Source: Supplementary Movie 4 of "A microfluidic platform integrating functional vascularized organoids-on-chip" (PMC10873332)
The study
The authors trap human spheroids or organoids in a U-cup-shaped site of a serpentine microchannel, surround them with endothelial cells and fibroblasts in fibrin gel, culture them under pumped medium, and test the cultures with fluorescent beads.

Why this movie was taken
It belongs to the experiments on blood vessel organoids made from human induced pluripotent stem cells. Green is GFP in the HUVECs (human endothelial cells) seeded in the gel; the organoid carries no GFP and its outline is not marked. Red is fluorescent polystyrene microbeads, injected live after 10 to 13 days on chip. Two clips run one after the other: a wider view (scale bar 200 µm), then a higher magnification (scale bar 50 µm) with several 3.2 µm beads. Bead size in the first clip and flow direction are not stated. The methods give 15 images per second for bead imaging. A clock in seconds is printed; it may restart at the second clip.

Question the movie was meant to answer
Where do the beads go relative to the green HUVEC structures, and how do they move?

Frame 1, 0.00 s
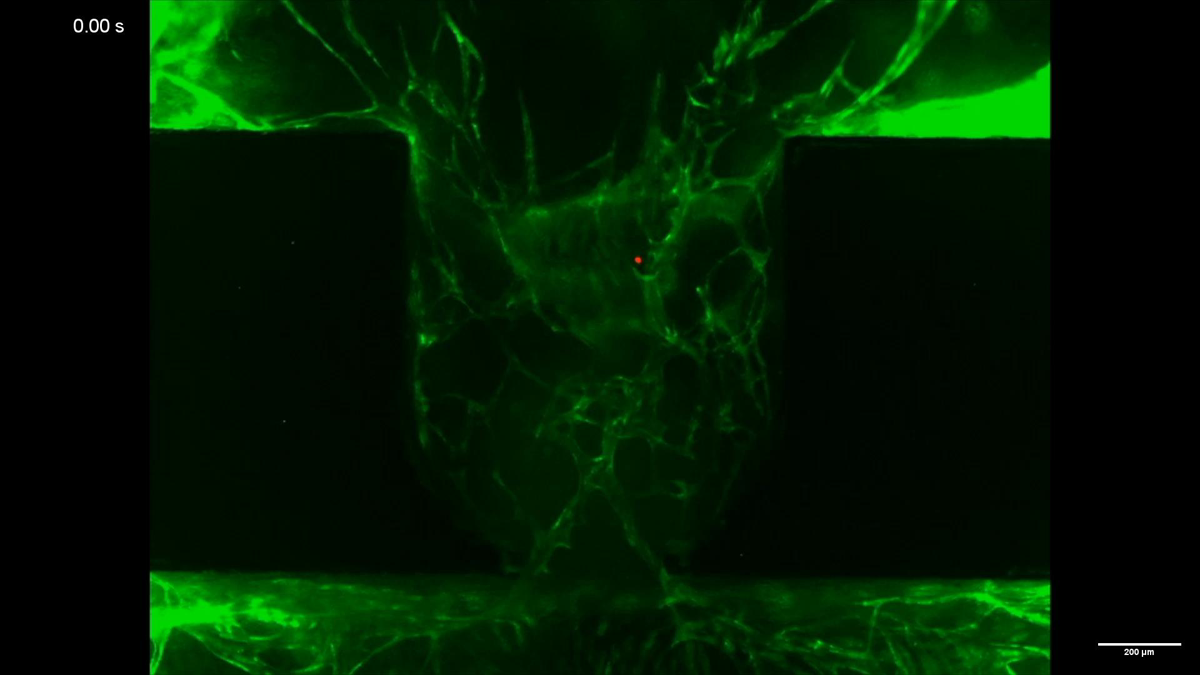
The HUVECs have built a branched, looped network through the fibrin gel in the U-shaped trap, and the experiment asks whether that network, with the organoid it surrounds, carries flow. In fibrin, endothelial cells typically join into cords and hollow them into lumens, while fibroblasts support them with growth factors and matrix. The blood vessel organoid grows its own endothelial cells and mural cells from iPSCs, and perfusion requires its vessels to join those of the HUVECs. Here only the HUVECs carry GFP, so the organoid, its vessels and the fibroblasts are invisible, and dark areas are not necessarily empty.

After 10 to 13 days on chip, HUVEC strands line the trap walls, enclose unlabelled spaces, and extend from the mouth toward the dense endothelium in the channel. At the narrow base, two strands converge upward from the lower channel into the mesh, a plausible route for flow, though GFP alone cannot show an open lumen.

One bead lies in the upper middle of the trap, beside a HUVEC strand and over a hazy, weakly labelled region that is probably out-of-focus endothelium. A single position cannot say whether it is inside a vessel, in the gel or stuck. Its path will be the test: a bead in a perfused lumen should move quickly along a confined track.

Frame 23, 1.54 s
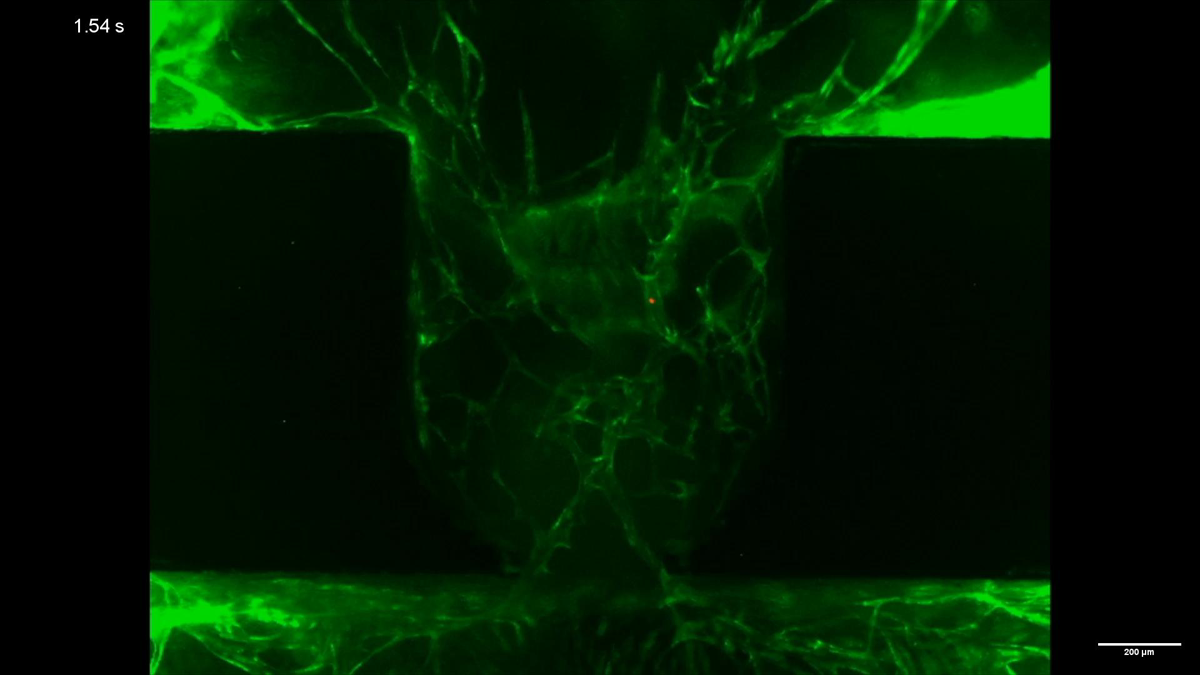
Fluid is carrying the bead along the HUVEC strand toward the base of the trap, so it was not stuck. It covers about 105 µm in 1.54 s, first creeping at roughly 20 µm/s beside a curved piece of endothelium, then exceeding 100 µm/s in the last half second as it joins the strand running down from there. Diffusion would move a micrometre-sized bead less than a few micrometres in this time. Fibrin pores measured about 1.7 µm in one preparation (PMC4538789), so a bead of a few micrometres would not slip through intact gel. A lumen under pressure is therefore the likeliest path.

The speed-up probably comes from the bead leaving slow fluid near a wall or junction for a narrower or faster segment, though pump pulsation could also contribute. The slow start lies just outside sharply labelled HUVECs, so an unlabelled organoid vessel feeding the strand is possible, but an out-of-focus HUVEC lumen would look similar. The endothelial network keeps its shape, but the GFP may be a still picture laid under the bead recording, so its stillness does not show that the walls are still.

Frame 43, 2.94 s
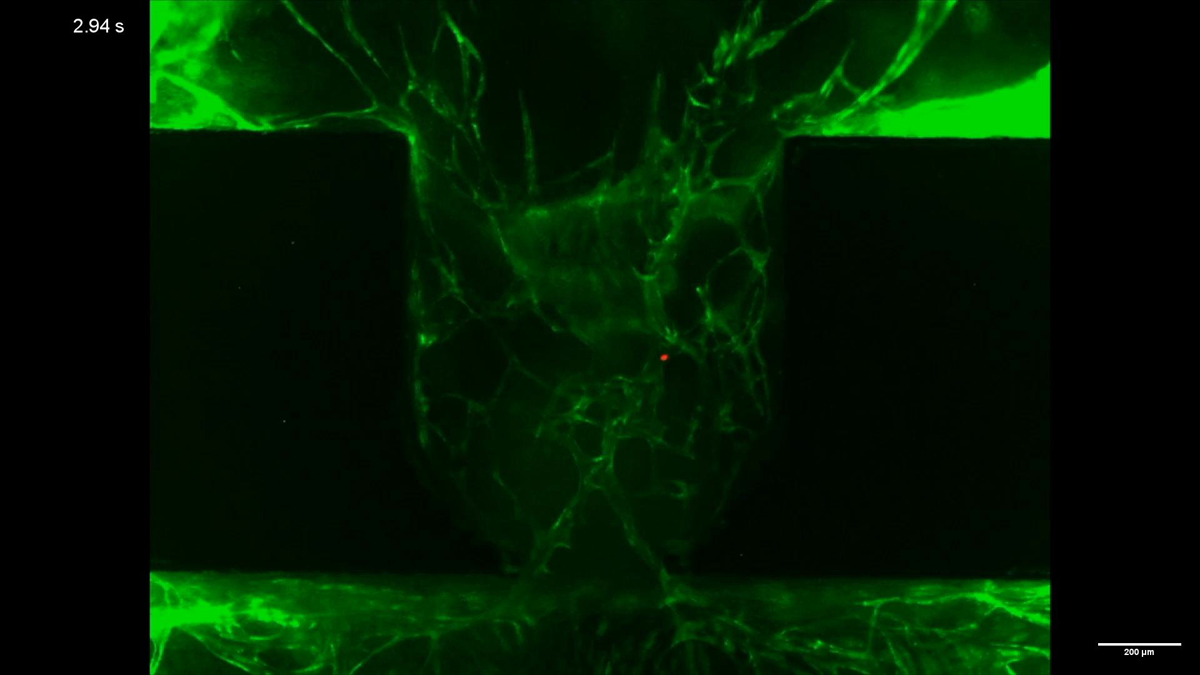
The HUVEC network is routing flow through a junction. The bead runs down the strand to a brightly labelled branch point, then turns out of it toward the central endothelial mesh instead of continuing into the branch toward the side wall. That sharp turn supports a confined path, since drift through open gel would not be expected to follow the endothelium to a node and change course there.

Speed changes along the way: roughly 250 µm/s just after the last note, then about 90 µm/s around the node and 70 to 80 µm/s beyond it. Flow is probably divided between branches or entering a wider lumen, although pulsing pump pressure or movement in depth would look similar. Some movement in depth is likely, because the bead fades almost to nothing as it reaches the node (about 1.9 to 2.0 s) and then returns larger and brighter on the far side. It is one bead throughout.

It now lies over only faint GFP, so this segment could be a dim HUVEC lumen or an unlabelled organoid vessel. Beyond it, the mesh and base strands remain a possible outlet.

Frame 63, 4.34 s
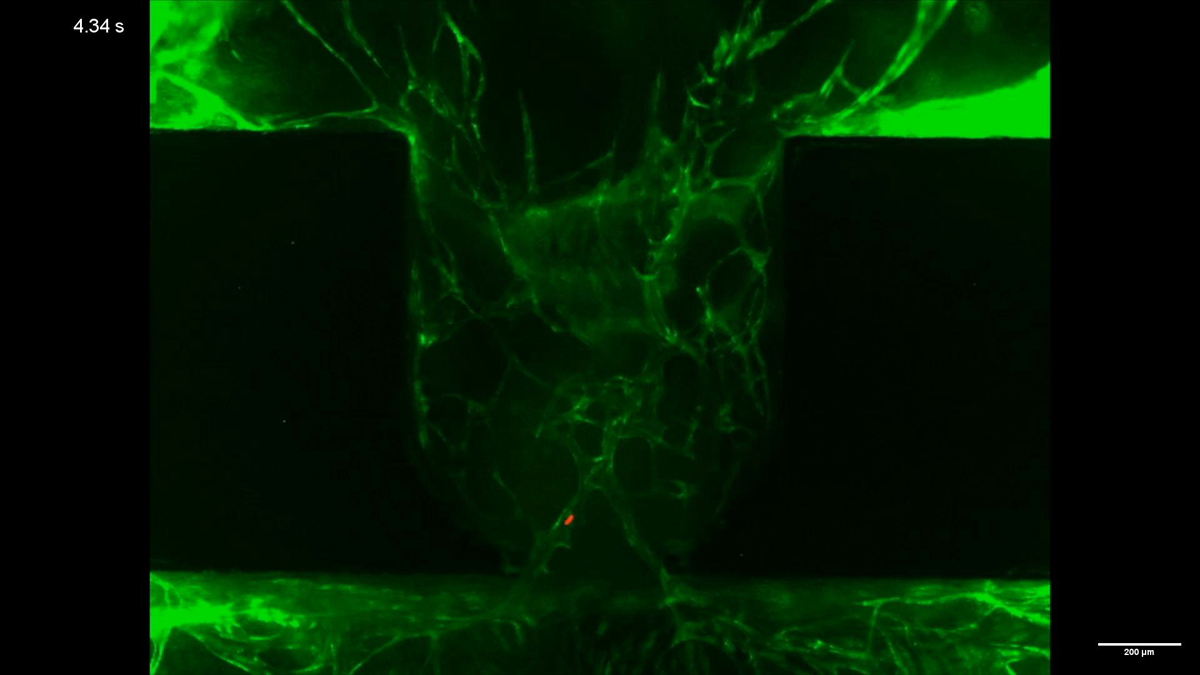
The HUVEC network is now draining flow toward the lower channel. The bead runs down the faintly labelled segment beside the central mesh, moves sideways into the mesh's main stem, and by 4.34 s lies in one of the two base strands. This supports the earlier guess that these strands are an outlet, and at least this one probably has an open lumen joined to the mesh above, although the bead has not yet been seen entering the channel.

Its progress is stop-and-go. It almost halts around 3.29 s, jumps at about 0.7 mm/s at 3.50 s, drifts sideways at 140 to 400 µm/s, then makes two bursts of about 1.1 mm/s (4.06 and 4.27 s) separated by moments at 200 to 400 µm/s. Small branches merging into a shared stem could raise the average speed if their combined cross-section shrinks. Fits and starts within one strand are better explained by pulsed pressure or by the bead touching walls and coming free, though uneven frame timing could exaggerate them. The bead's image is stretched along the strand, as expected from motion during exposure.

This stretch therefore looks like HUVEC vessel. Whether any of the earlier route crossed organoid vessels remains unresolved.

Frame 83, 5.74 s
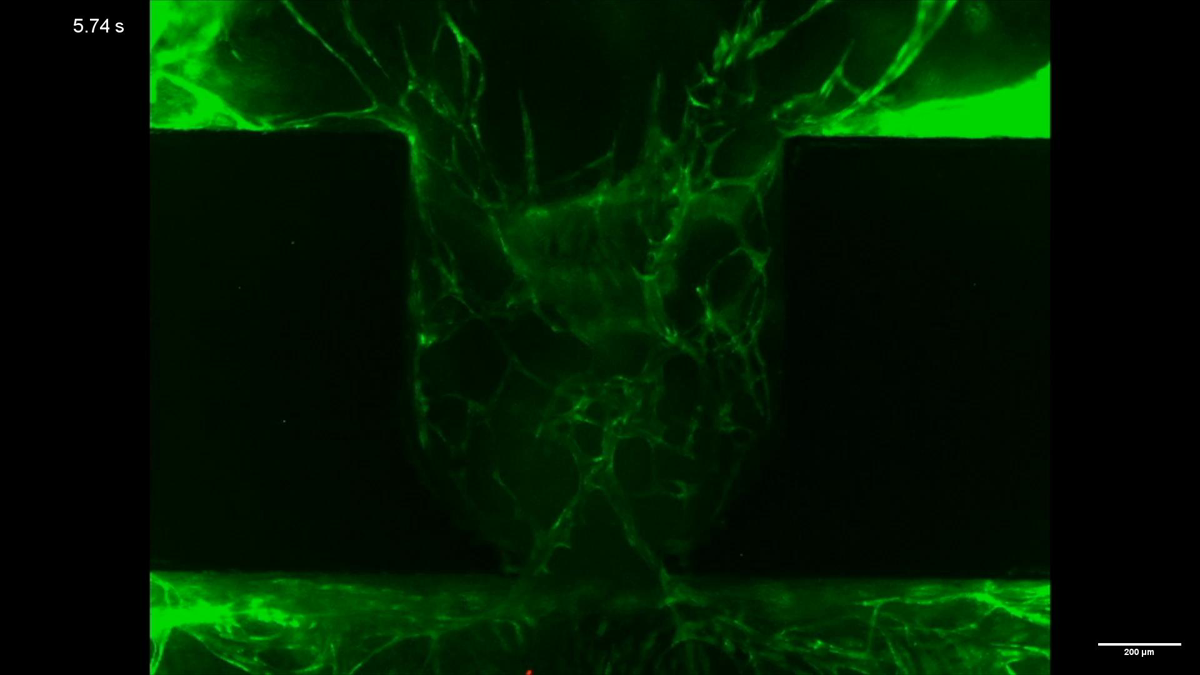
The HUVEC strand delivers the bead into the endothelium-lined lower channel region, which strongly supports the base strand being an open drainage route. The bead runs down the strand and past the trap base at 1.1 to 1.2 mm/s, the fastest sustained stretch so far. Just past the outlet it drops to about 350 µm/s, surges once more to about 850 µm/s as it changes direction (4.69 s), then slows steadily from about 290 µm/s to around 100 µm/s by 5.0 s. By 5.74 s it creeps at about 40 µm/s at the edge of the field. Its image shortens from a streak to a dot, as expected when it moves less during each exposure.

A narrow vessel emptying into a much wider space would produce braking, because the same flow spreads over a larger cross-section. The surge and the smooth decline after it also fit a pump pulse dying away. The bead crosses the region with little sideways drift instead of being swept along the channel, so local axial flow is probably weak, or the bead is near a surface or still inside a HUVEC structure there. Its final fate is not visible, and passage through organoid vessels remains untested.

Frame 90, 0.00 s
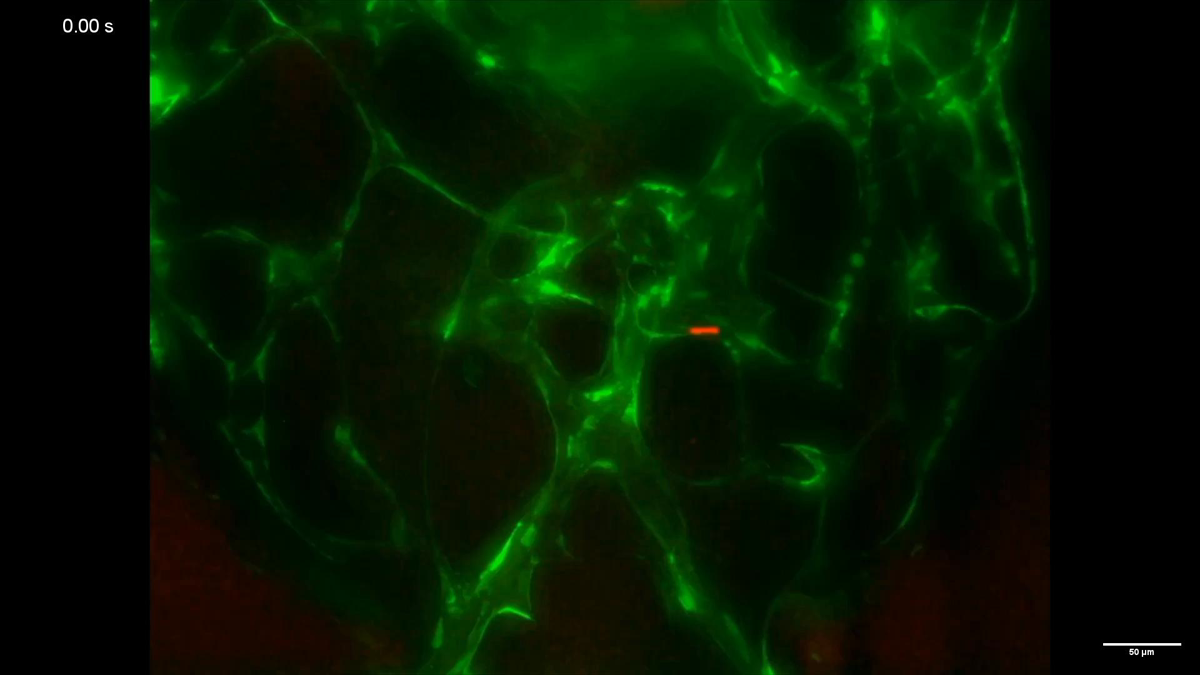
The first clip ends with the bead lingering at the edge of the lower channel region and then leaving the field, so flow there was weak where it exited, and its final fate is unknown.

The second clip shows the HUVEC network around the same outlet: the forked base strands, the stem above them and the hook-shaped branch are all recognisable. The stem and its two legs look like broad bands with brighter edges, as expected of endothelium around a lumen. Beside the mesh, a broad, dimly labelled band bordered by brighter lines runs down and bends into the stem, along the route the first clip's bead took, so it is probably a wide HUVEC side vessel. A 3.2 µm bead already appears as a streak about 19 µm long, lying along the lower wall of this vessel close to the stem. If exposure filled the whole 1/15 s interval, it was moving at about 240 µm/s, faster if exposure was shorter. One streak cannot show direction, but a bead moving along this vessel would suggest that it carries flow into or out of the stem.

The same landmarks measure about 1.5 times farther apart by the first clip's scale bar, so absolute speeds carry that uncertainty.

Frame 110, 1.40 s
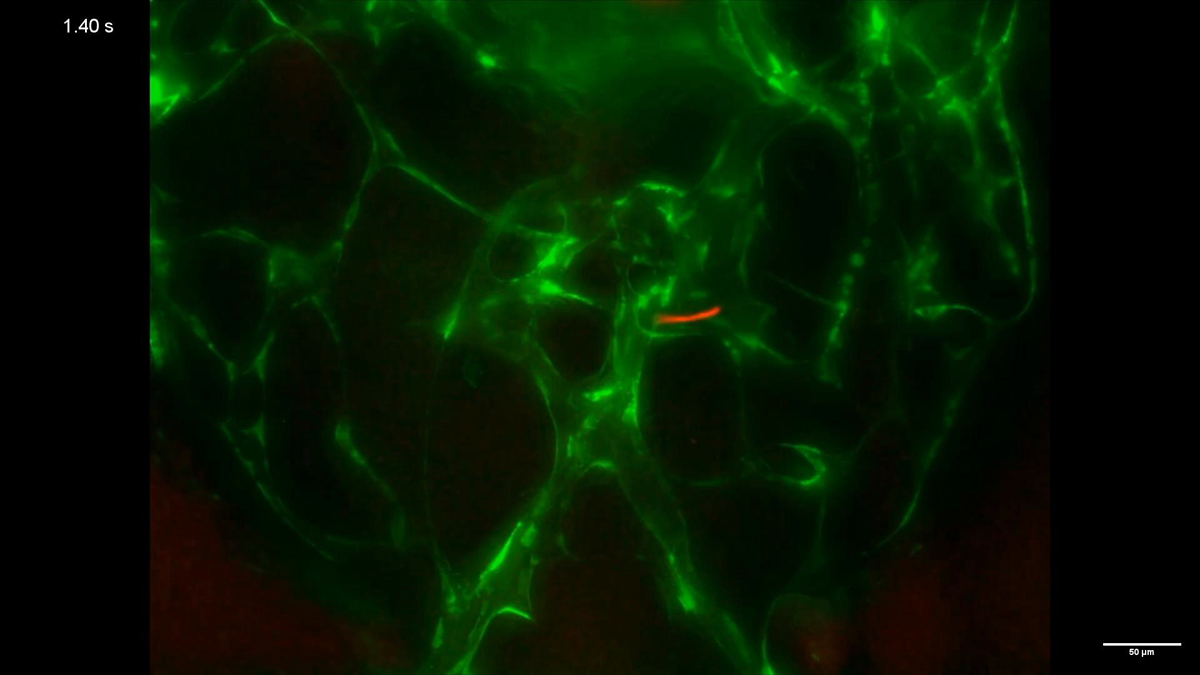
The HUVEC outlet is carrying beads one after another, out of the wide side vessel, into the stem and down both legs, so both legs are open drains. The first bead creeps along the lower wall of the side vessel at about 0.23 mm/s, then enters the stem at roughly 1.4 mm/s and runs down the leg nearer that vessel (0.14 and 0.21 s). A second comes down the side vessel at 0.77 s, turns through the stem at 0.84 s and takes the same leg at 0.91 s. A third, out of focus beside the mesh at 1.12 and 1.19 s, passes through the stem into the opposite leg (1.26 and 1.33 s), the one the first clip's bead used. The direction matches the first clip: into the stem and out through the legs.

Beads following one another into the same stem therefore part at its fork, as expected where one vessel divides its flow between two daughters. A bead's position across the stem probably helps decide which leg it enters.

A fourth bead appears at the bright node above (1.26 s) and is curving into the stem by 1.40 s. Between 1.26 and 1.33 s it moves only about 0.26 mm/s while the third runs at about 1.8 mm/s in its leg. A pump pulse alone would not explain such a difference at one instant, so vessel calibre and branching probably set much of the speed, although movement in depth would be hidden.

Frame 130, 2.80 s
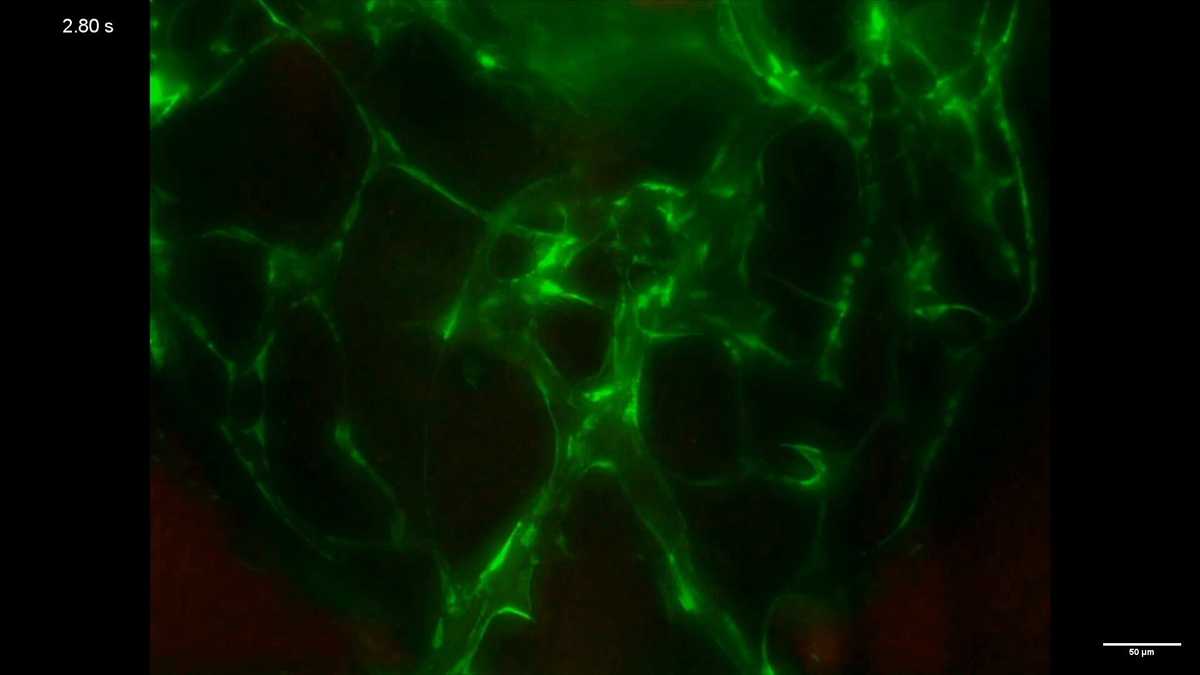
The HUVEC outlet passes its fourth bead and then shows no further traffic. The bead last seen curving into the stem runs down it at 1.47 s, enters the leg opposite the side vessel at 1.54 s and is at the foot of that leg by 1.61 s, moving at roughly 0.9 to 1.6 mm/s. Two of the four beads have now left by each leg, so the stem divides its flow between two open outlets, though four beads cannot give the proportions.

No bead is in the vessels from 1.68 to 2.80 s. This does not mean flow stopped, because beads are sparse tracers. A pause in pumping would look the same.

No bead that was tracked lodges on the endothelium or leaves the vessels for the gel, so this stretch probably carries 3.2 µm particles through without trapping or obvious leakage. Two blurred spots in the bead channel do stay put throughout, one at the upper margin and one near the foot of the leg nearer the side vessel. They could be out-of-focus trapped beads or autofluorescence. Leakage of smaller molecules is not tested, and if the GFP is a still picture, it cannot report whether the vessel walls move.

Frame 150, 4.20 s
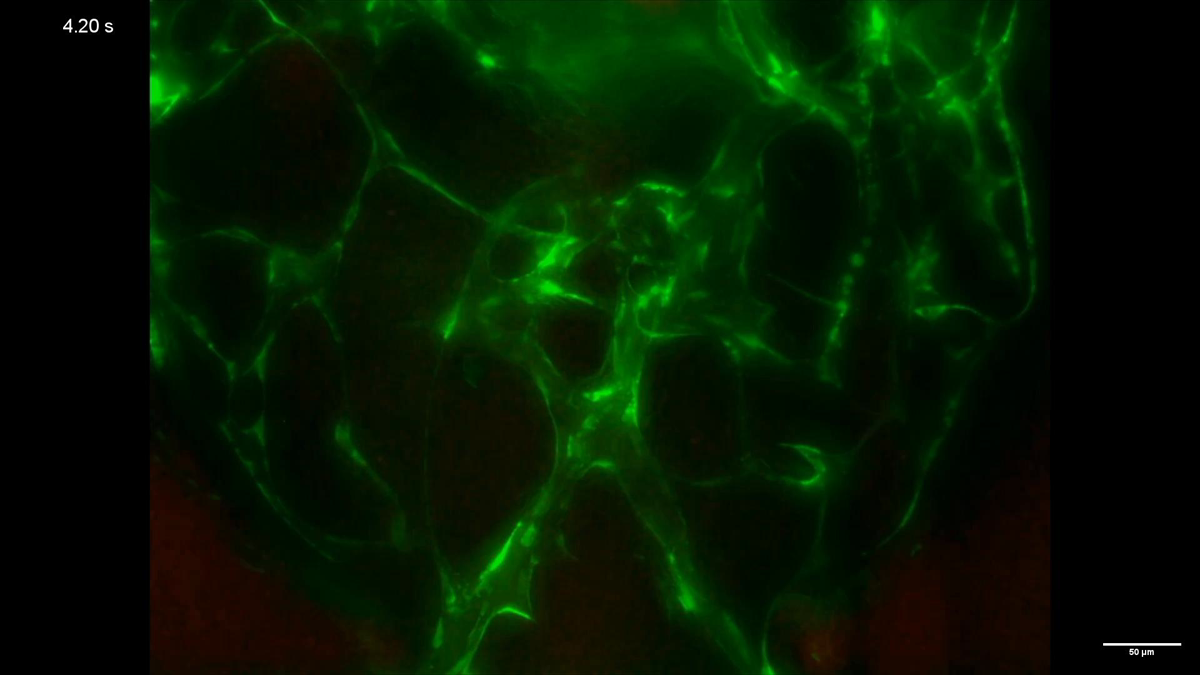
The wide HUVEC side vessel delivers two more beads, and the stem sends them down different legs. The first enters the side vessel at 2.94 s as a blur, sharpens at 3.01 s, turns into the stem at 3.08 s and streaks down the opposite leg at 3.15 s, at about 1.6 mm/s. The second comes into the field along the strand above (3.08 s), passes the bright node where the first clip's bead turned (3.15 to 3.22 s), bends smoothly down the side vessel at 3.29 s, and leaves by the nearer leg at 3.36 and 3.43 s. Strand, node, side vessel, stem and leg are thus one connected path, followed in full by a single bead in about 0.4 s.

The second bead is slow at the node, about 0.4 mm/s, at the very moment the first is racing through the stem. It then accelerates to roughly 2 mm/s in the side vessel and stem. Two such different speeds at one instant mean that position in the network matters, whatever the pump is doing. Flow from several branches converging on the stem would explain it, although motion in depth could hide part of the speed at the node.

No bead is seen from 3.50 to 4.20 s.

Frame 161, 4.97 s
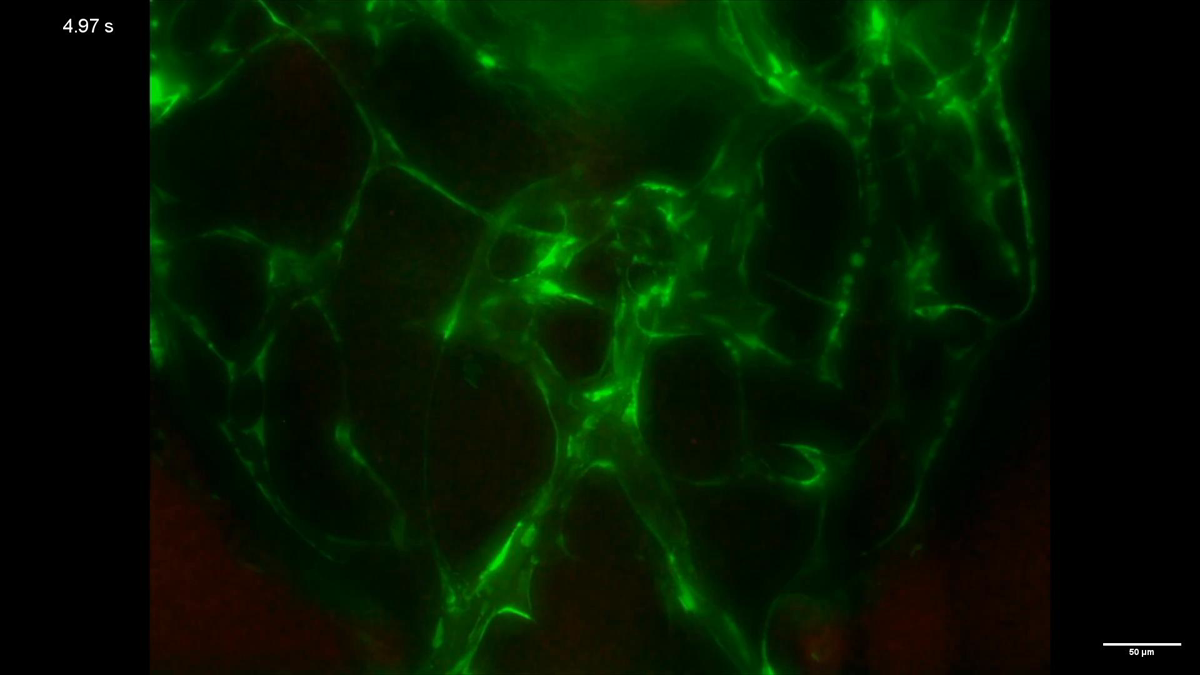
The HUVEC network shows no visible change and no bead passes, so this interval adds little about flow. The bead-free stretch since 3.50 s now lasts about 1.5 s, similar to the earlier gap between the bead leaving by the leg at 1.61 s and the next arrival at 2.94 s. Beads therefore seem to reach this outlet singly or in small, irregular groups, as expected of sparse tracers dividing among many upstream branches. A pause in pumping remains possible, because without a bead in view nothing here reports whether fluid is moving.

The stem and both legs keep their outlines. Endothelial remodelling normally takes minutes to hours, so no change is expected within a second, and GFP that may be a still picture could not show the walls pulsing. No tracked bead has stayed behind on the endothelium or in the gel, which still fits clean transit of 3.2 µm particles, though only six have tested it here.

